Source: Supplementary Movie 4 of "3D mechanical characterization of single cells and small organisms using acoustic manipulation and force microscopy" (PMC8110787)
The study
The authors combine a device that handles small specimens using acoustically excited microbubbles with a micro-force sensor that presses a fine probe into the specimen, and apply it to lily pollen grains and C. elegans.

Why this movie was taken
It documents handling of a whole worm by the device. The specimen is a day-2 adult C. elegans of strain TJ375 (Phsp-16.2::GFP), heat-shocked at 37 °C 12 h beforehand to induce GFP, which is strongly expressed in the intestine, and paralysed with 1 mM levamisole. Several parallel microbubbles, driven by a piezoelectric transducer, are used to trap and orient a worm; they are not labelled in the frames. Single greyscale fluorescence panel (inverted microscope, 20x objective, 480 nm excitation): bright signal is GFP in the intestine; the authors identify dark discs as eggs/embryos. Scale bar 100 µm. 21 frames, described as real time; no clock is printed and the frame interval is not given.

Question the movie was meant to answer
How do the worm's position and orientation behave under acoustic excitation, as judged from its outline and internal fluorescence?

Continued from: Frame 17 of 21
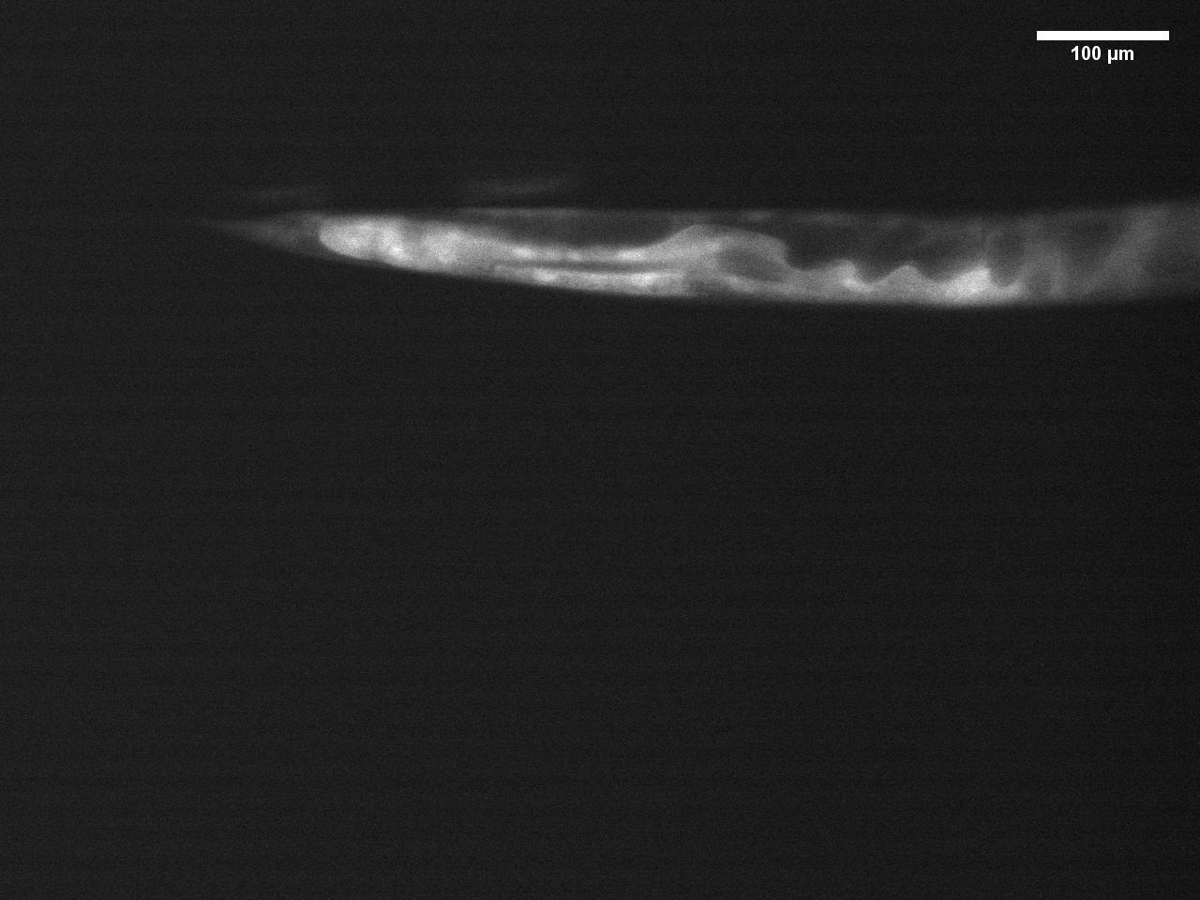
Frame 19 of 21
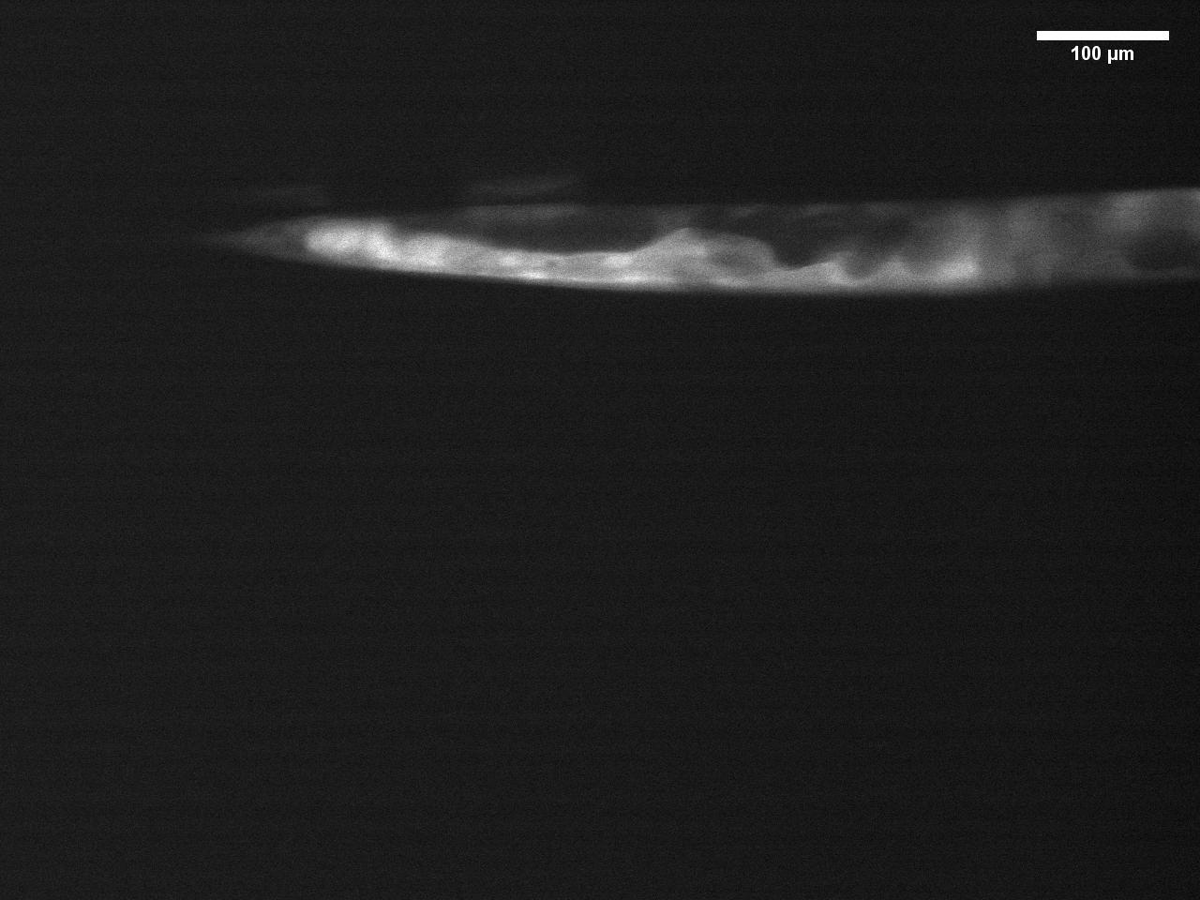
The worm keeps rolling toward its starting view, with gut and probable gonad side by side, while its slide turns tail-first again. The posterior GFP-filled gut thins against its flank, the two bands around the probable lumen merge as that plane turns away, and the dark probable gonad compartment opens a little wider. Toward the head, gut signal lies on the opposite flank, facing a dark, egg-like profile that becomes clearer from frame 18. This mirrors frames 9 and 10 and already resembles frame 1, as expected near the end of a full turn.

The end of the gut advances about 10 µm tail-first, mostly after frame 18, while the scalloped edge moves slightly less, so some tilt may add to the slide. The tail tip shifts toward the gut side as the nearer mid-body moves the other way, and the bend eases, so the body looks straighter. Axial drift has now reversed twice, near frames 9 and 17, a little under half a turn apart; a fixed, curved body meeting bubble-driven flow at changing angles could explain that, but this is a guess.

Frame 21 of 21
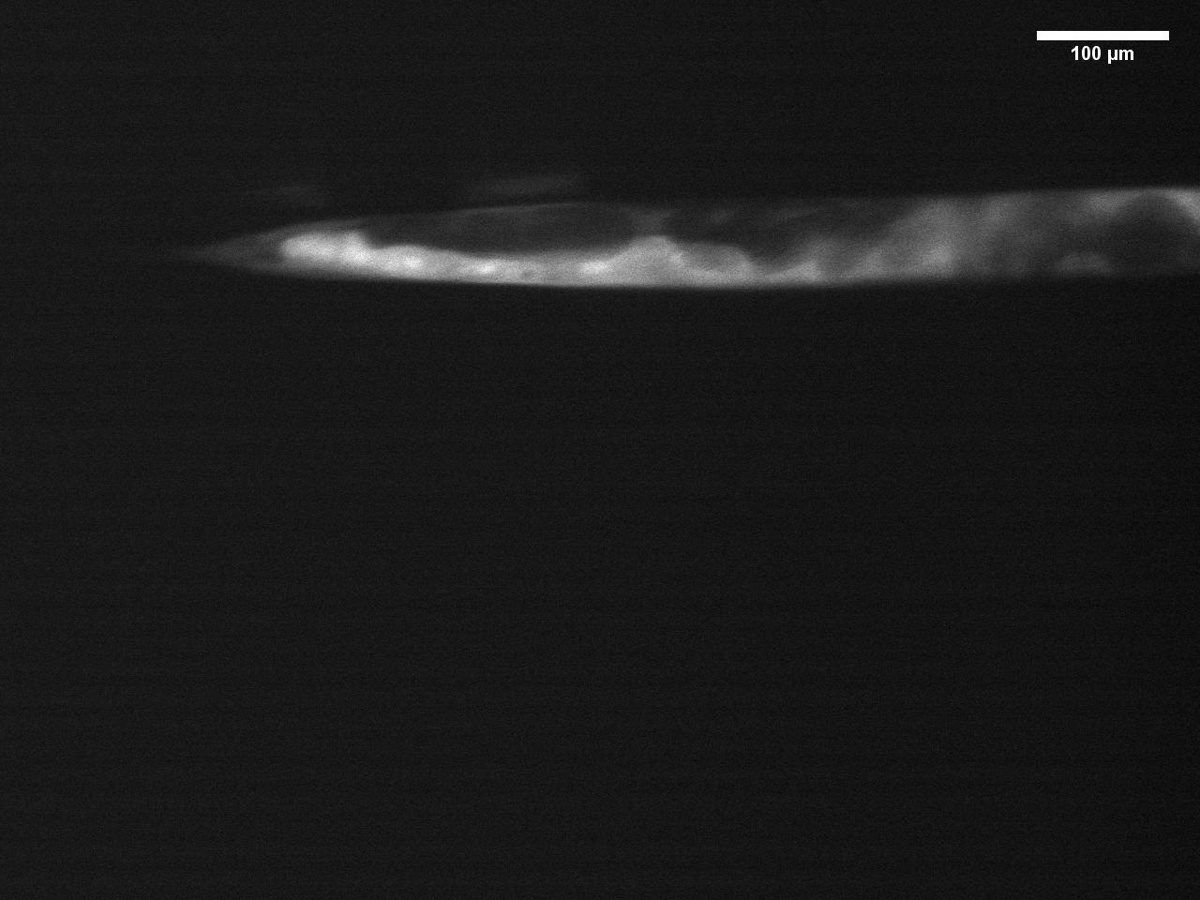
The worm comes back to its starting view, completing one whole turn about its long axis. The GFP-filled posterior gut lies in a narrow band along its starting flank, while the probable gonad compartment opens to more than half the body width. The bridge between the two dark compartments, already faint, sharpens by frame 21. It last showed clearly in frame 10, with gut and gonad on swapped sides, so the two views are mirror images about half a turn apart, probably from opposite dorsal and ventral sides. Toward the head, the egg-like profile becomes a clearer round disc as gut signal shifts around it.

The worm has not come to rest: the slide stays tail-first and is faster than before, carrying the posterior gut another 20 µm or so past the stationary streaks. Tail-first motion at a similar pace also marked this orientation at the start, which modestly supports a link between drift and roll angle. The tail tip again sits nearer the gut-side flank, and no bending wave appears, so the paralysed worm still behaves as a passively turned, nearly rigid body. Rocking would have repeated the early views in reverse, and none of the views past the half-turn did so. The sound state remains unseen.

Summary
The specimen is a levamisole-paralysed hermaphrodite whose pressurised cuticle and contracted muscle make it behave as a nearly rigid, slightly curved rod. GFP made after heat shock fills its intestine, so the gut reports roll angle as it moves relative to the dark compartment (probably gonad) and the eggs.

No clock is available, so times are frame numbers. The worm started with gut and probable gonad side by side (frame 1), probably a dorsal or ventral view. Its gut turned broad-side on (frames 6–7, nearer lateral), then reached the opposite flank (frames 9–10), giving a mirror image of frame 1. The gut broadened again through frames 12–15, moved back toward its starting flank by frame 17, and regained its initial view by frame 21.

While rolling, the worm slid about 50 µm tail-first to around frame 9, about 80 µm headward to around frame 17, then about 27 µm tail-first. It finished within a few micrometres of its start, still sliding. The body's fixed bend, up to about 18 µm deep, bowed first to one side and then to the other as it was carried round. Streaming or radiation force from the bubbles probably drove this, as no swimming wave appeared. In related devices, bubble streaming can be switched out of plane to rotate cells and organisms (PMC8295982).

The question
The movie answers this for orientation and partly for cause. The worm makes one full turn about its long axis in one direction. Gut and dark compartment exchange flanks between frames 1 and 10, then exchange back by frame 21. Views in the second half match those of the first half only as mirror images, in the same forward order, and the bend is reversed; rocking would have repeated the early views unmirrored and backward. Frames 1 and 21 are nearly identical. The outline's long axis tilts by only about 4°, much of which the fixed curve could explain. Position is less tightly held, with an axial excursion of about 80 µm and sideways swings of up to 40–50 µm at the visible ends.

The turn averages about 18° per frame, but no rate in seconds can be given. Two fixed streaks along one flank are probably the gut's GFP reflected in bubble caps: they brighten strongly around frames 8–10, when the gut lies along that flank, and the pollen movie (Movie 1) shows a similar reflection of the grain in a curved cap. The bubbles are thus seen only indirectly. Without a sound-off period, acoustic causation is not proved. The clip ends mid-motion, so it does not show the worm being stopped at a chosen angle.

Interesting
First, axial drift reverses twice, near frames 9 and 17, and nearly cancels over the turn. A fixed, curved body meeting local flow differently at each angle could cause this. Confidence is low to moderate, from one turn. Recording several turns, with tracer beads and straighter or more curved worms, would test it.

Second, the intestine's edge is scalloped around rounded profiles in frames 16 and 17. Stiff eggs may be indenting softer gut, so local stiffness measured by a probe could depend on roll angle. I am fairly confident of the close packing, less so of indentation. Optical sections with eggshell and gut-membrane markers, plus force measurements at known angles in egg-bearing and eggless worms, would test it.

Third, GFP stays bright near the posterior end of the gut in frames 1, 7, 12, 17 and 21, from every side. The last intestinal cells may induce hsp-16.2 more strongly or retain more GFP, but thickness and focus could mimic this. In other TJ375 worms, one group of dim animals expressed the reporter most prominently in the fifth and ninth (last) intestinal rings, whereas bright animals favoured the first and fifth (PMC2906502), so a posterior hotspot is plausible but varies between individuals. Confidence is low. Confocal imaging normalised to a constitutive gut reporter would test it.

